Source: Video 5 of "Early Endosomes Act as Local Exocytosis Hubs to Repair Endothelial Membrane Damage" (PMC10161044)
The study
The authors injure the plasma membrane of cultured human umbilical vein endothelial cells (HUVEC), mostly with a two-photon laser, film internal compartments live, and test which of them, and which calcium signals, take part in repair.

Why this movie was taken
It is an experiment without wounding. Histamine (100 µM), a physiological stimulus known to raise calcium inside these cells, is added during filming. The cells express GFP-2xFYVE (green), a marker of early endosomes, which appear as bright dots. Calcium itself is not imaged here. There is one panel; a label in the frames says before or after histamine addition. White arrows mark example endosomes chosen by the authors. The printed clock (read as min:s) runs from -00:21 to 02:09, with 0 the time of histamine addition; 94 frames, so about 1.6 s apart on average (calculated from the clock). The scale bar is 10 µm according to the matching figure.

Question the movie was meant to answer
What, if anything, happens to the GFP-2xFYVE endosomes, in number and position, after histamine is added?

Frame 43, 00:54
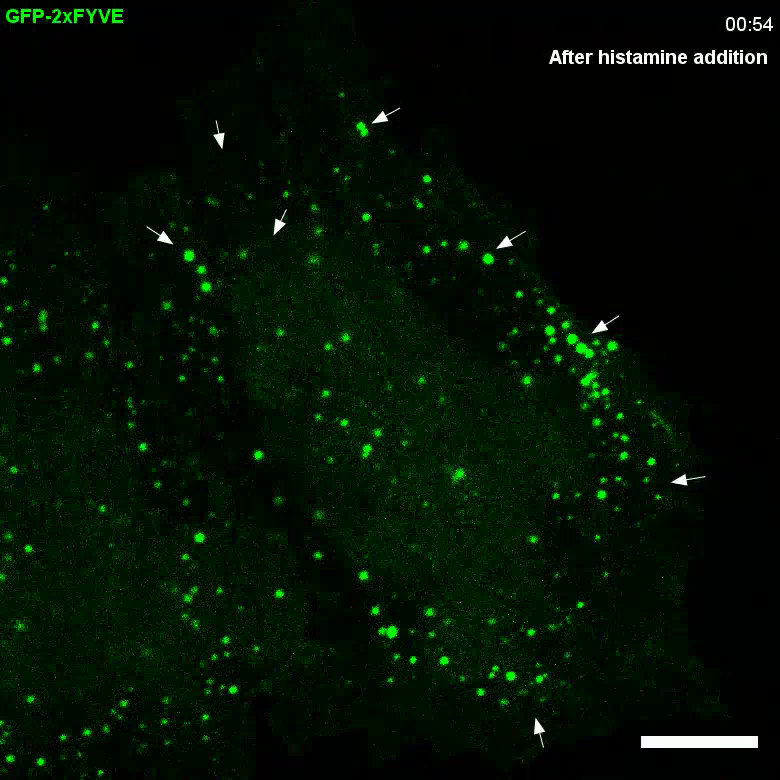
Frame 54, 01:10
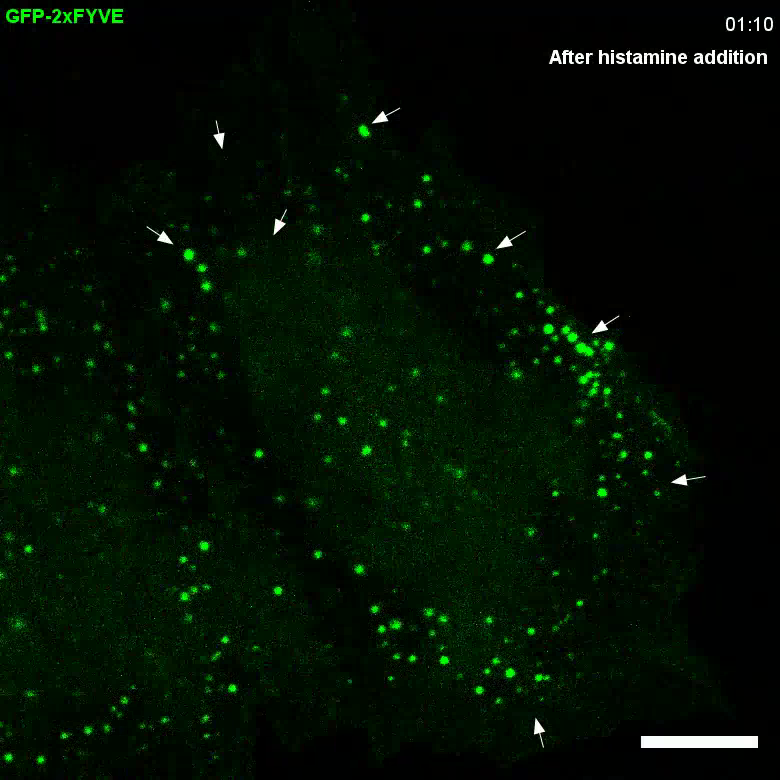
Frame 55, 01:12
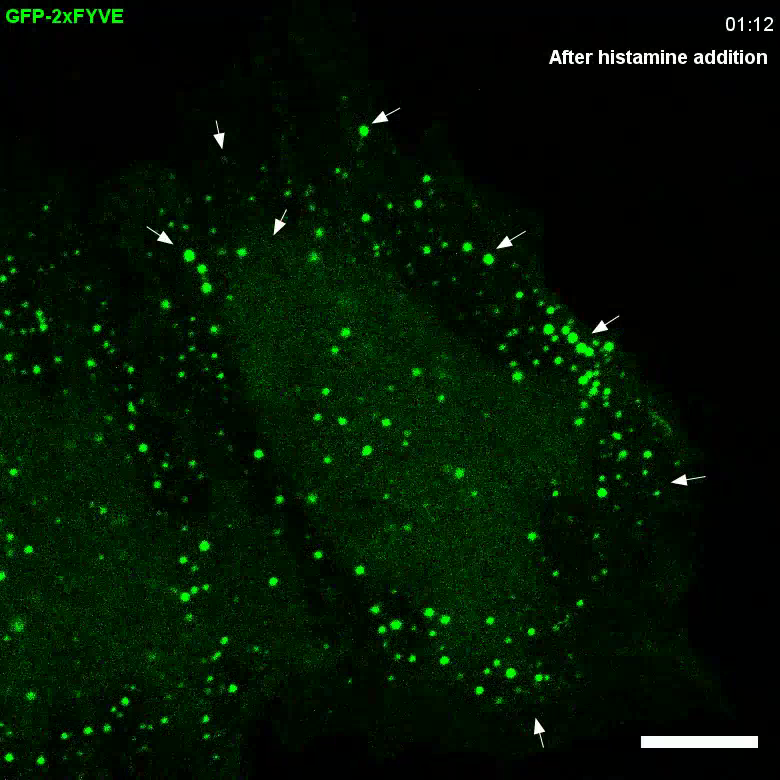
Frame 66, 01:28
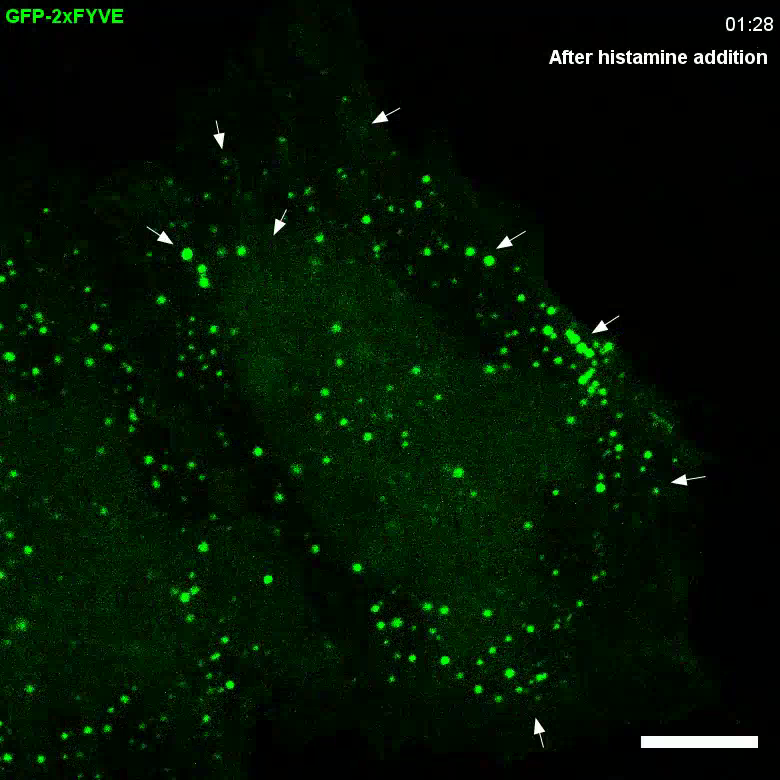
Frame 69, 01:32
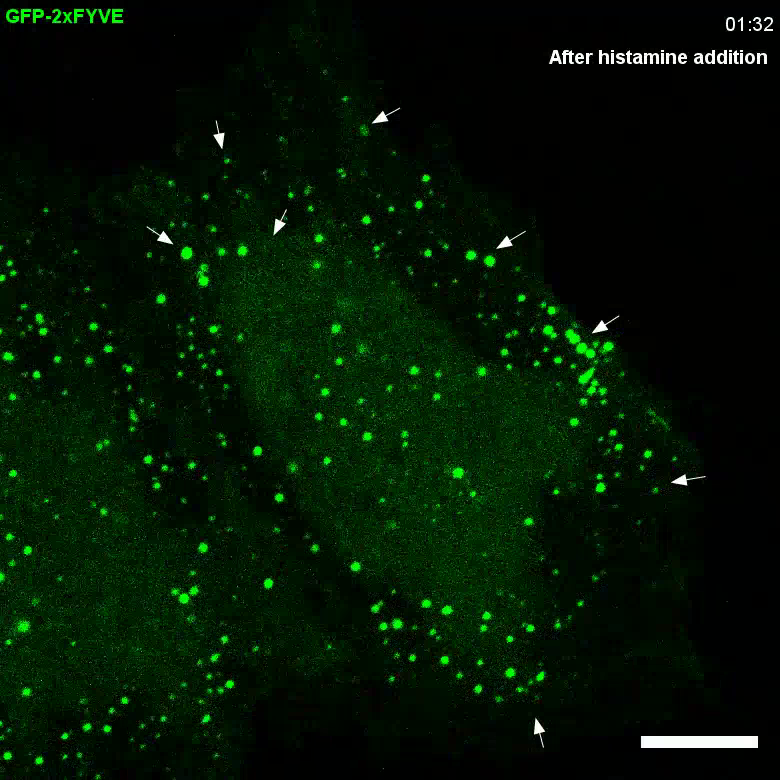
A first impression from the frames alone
Slow inward creep of about 5 µm begins long after histamine and ends in fading. The first endosome barely moves through baseline and the first 50 s of histamine. It then advances gradually toward the cell centre by roughly 5 µm between about 00:54 and 01:45, near 0.1 µm/s, shifts partly back, and dims sharply around 02:00 to 02:04. A second endosome, nearer the free edge, creeps inward by a similar distance from about 01:06 and also fades as it enters the thick body. This differs from the pause-and-run motion at 0.4 to 0.5 µm/s and far exceeds the median creep of the population. Slow dynein transport, actomyosin flow or late histamine-driven contraction are possible. The joint fading could be PI3P loss during maturation or a path that changes depth. Distances are estimated from the contact sheets.

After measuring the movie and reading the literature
Two endosomes move inward in unsynchronised steps
In this one movie, two of about 200 tracked early endosomes move roughly 5 µm toward the cell centre late in the recording, but unevenly and in stops and starts that their neighbours do not share, which looks like ordinary endosome traffic; a delayed effect of histamine could not be tested without an untreated control.

Whether histamine causes this movement cannot be tested here: there is one histamine movie, no vehicle, 19 s of baseline and no calcium or cytoskeletal label.

What is seen is real. Two early endosomes beside the thick part of one HUVEC travel about 5.8 and 5.2 µm toward the cell centre late in the movie. A is one automatic track over all 94 frames; B needed hand-seeded tracking across one jump.

The description as slow creep fails for both. B is a staircase of runs at 0.2-0.5 µm/s between near-stationary pauses, which meets the reader's own refuting condition. A runs, pauses 16 s, moves 4.9 µm in 30 s at an average 0.15 µm/s, reverses 2 µm and turns inward again. Inside that 30 s phase its speed varies from 0.02 to 0.43 µm/s, partly noise. A also stepped 0.7 µm inward before histamine. Its excursion is the largest of 202 tracks in that window.

A shared contraction or flow is not supported. All 13 other tracks around A and 19 around B moved less than 1 µm while these two travelled. Two measurements lean the other way. Endosomes on the free-edge side do share a small inward drift after histamine, 0.15 µm over 54-103 s, absent before; it is about 3% of A's path and starts early. Directed episodes are nominally rarer before histamine, 1 of 194 against 11 of 647 at 11-56 s, p = 0.31. Neither explains a late onset: at 56-116 s the count is 8 of 999.

Fading is most likely departure from the focal plane, by inference. A recovers fully in one frame at 104 s, although its width does not differ from simulated dimming. B widens more than simulated dimming but stays dim to the end, so PI3P loss remains possible for B. Reference endosomes are nearly steady at these times, and dimming with return is common, 108 of 207 tracks by a lenient count.

No excursion this long appears in the other 2 2xFYVE movies, but 2-3 µm ones do. The paper reports no change in number, Fig 4D ends at 40 s, and the Video S5 caption says vesicles are very dynamic and move in z. Runs, rests, slow phases and reversals of early endosomes are established (PMC3167862). I judge this ordinary traffic of two endosomes.

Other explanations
1. Late histamine-driven contraction or actomyosin flow (about 5%). Against: 32 of 32 neighbour measurements under 1 µm; directed episodes 8 of 999 at 56-116 s against 1 of 194 before (p = 1.0); share moving over 1 µm in 19 s is 4.1% before and 1.1-3.4% after. For: the small shared drift on the free-edge side after histamine. Vehicle test cannot be run.
2. Release from a calcium-induced arrest (about 5%). PMC7889693 reports transient freezing after ionomycin in HeLa. Against: steps over 0.4 µm are 0.89% before, 1.3% at 7-54 s, 0.82% later, no early freeze. Calcium not imaged; filtering to long tracks under-represents fast endosomes.
3. A distinct slow transport mode for A alone (about 7%). For: low 30 s average. Against: speed varies 0.02-0.43 µm/s, and it reverses.
4. Linking error or drift (under 3%): checks.
Fading, judged separately: PI3P loss about 5% for A (full recovery in one frame) and 20% for B (widened spot and small rebound favour defocus, but it stays dim to the end). More than 50% reversible dimming occurs in 108 of 207 tracks of at least 50 frames (lenient count that includes movie-wide dips), so fading with return is common here.

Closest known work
Nearest: PMC3167862 (opened). GFP-Rab5 early endosomes in HeLaM/RPE switch between runs and rests, occasionally reverse, show bursts interrupted by slower translocations and several rates within one track; dynein drives long inward moves. Same behaviour. Differs: 28 frames/s, much faster peaks, no histamine, not HUVEC. Left as new: only that one HUVEC endosome averaged 0.15 µm/s for 30 s.
PMC10662051 (opened): reconstituted dynein/KIF16B vesicles run, pause and reverse without regulators. In vitro.
PMC8394768 (opened): GFP-Rab5 endosomes split into slow and fast, switching persistence. Ensemble statistics.
PMC6163544 (opened): early endosomes move bidirectionally at variable speed. U2OS.
PMC7889693 (opened): calcium/APPL1/dynein inward movement of an EGF endosome cohort within 10 min; ionomycin freezes endosomes. HeLa, cohort, different stimulus.

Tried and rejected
Wrong-object linking: rejected. Whole-field drift: median under 1 px over frames 43-78. Local flow: too small, about 0.15 µm. Movie-wide focus loss as cause of the A/B fades: rejected; accepted for 54-70 and 88-89 s. My earlier claim that A's spot widens beyond what dimming gives: tested and withdrawn. My earlier description of A's glide as near-steady: withdrawn. Higher rate of directed episodes after histamine: not shown, not excluded. A late rise: not seen, 11 of 647 at 11-56 s and 8 of 999 at 56-116 s (p = 0.10); tracks recur across blocks, so these tests are approximate. The tracker used does recover A as the top mover. Part of a check crashed and was redone in a check. Tracks under 25 frames were dropped.

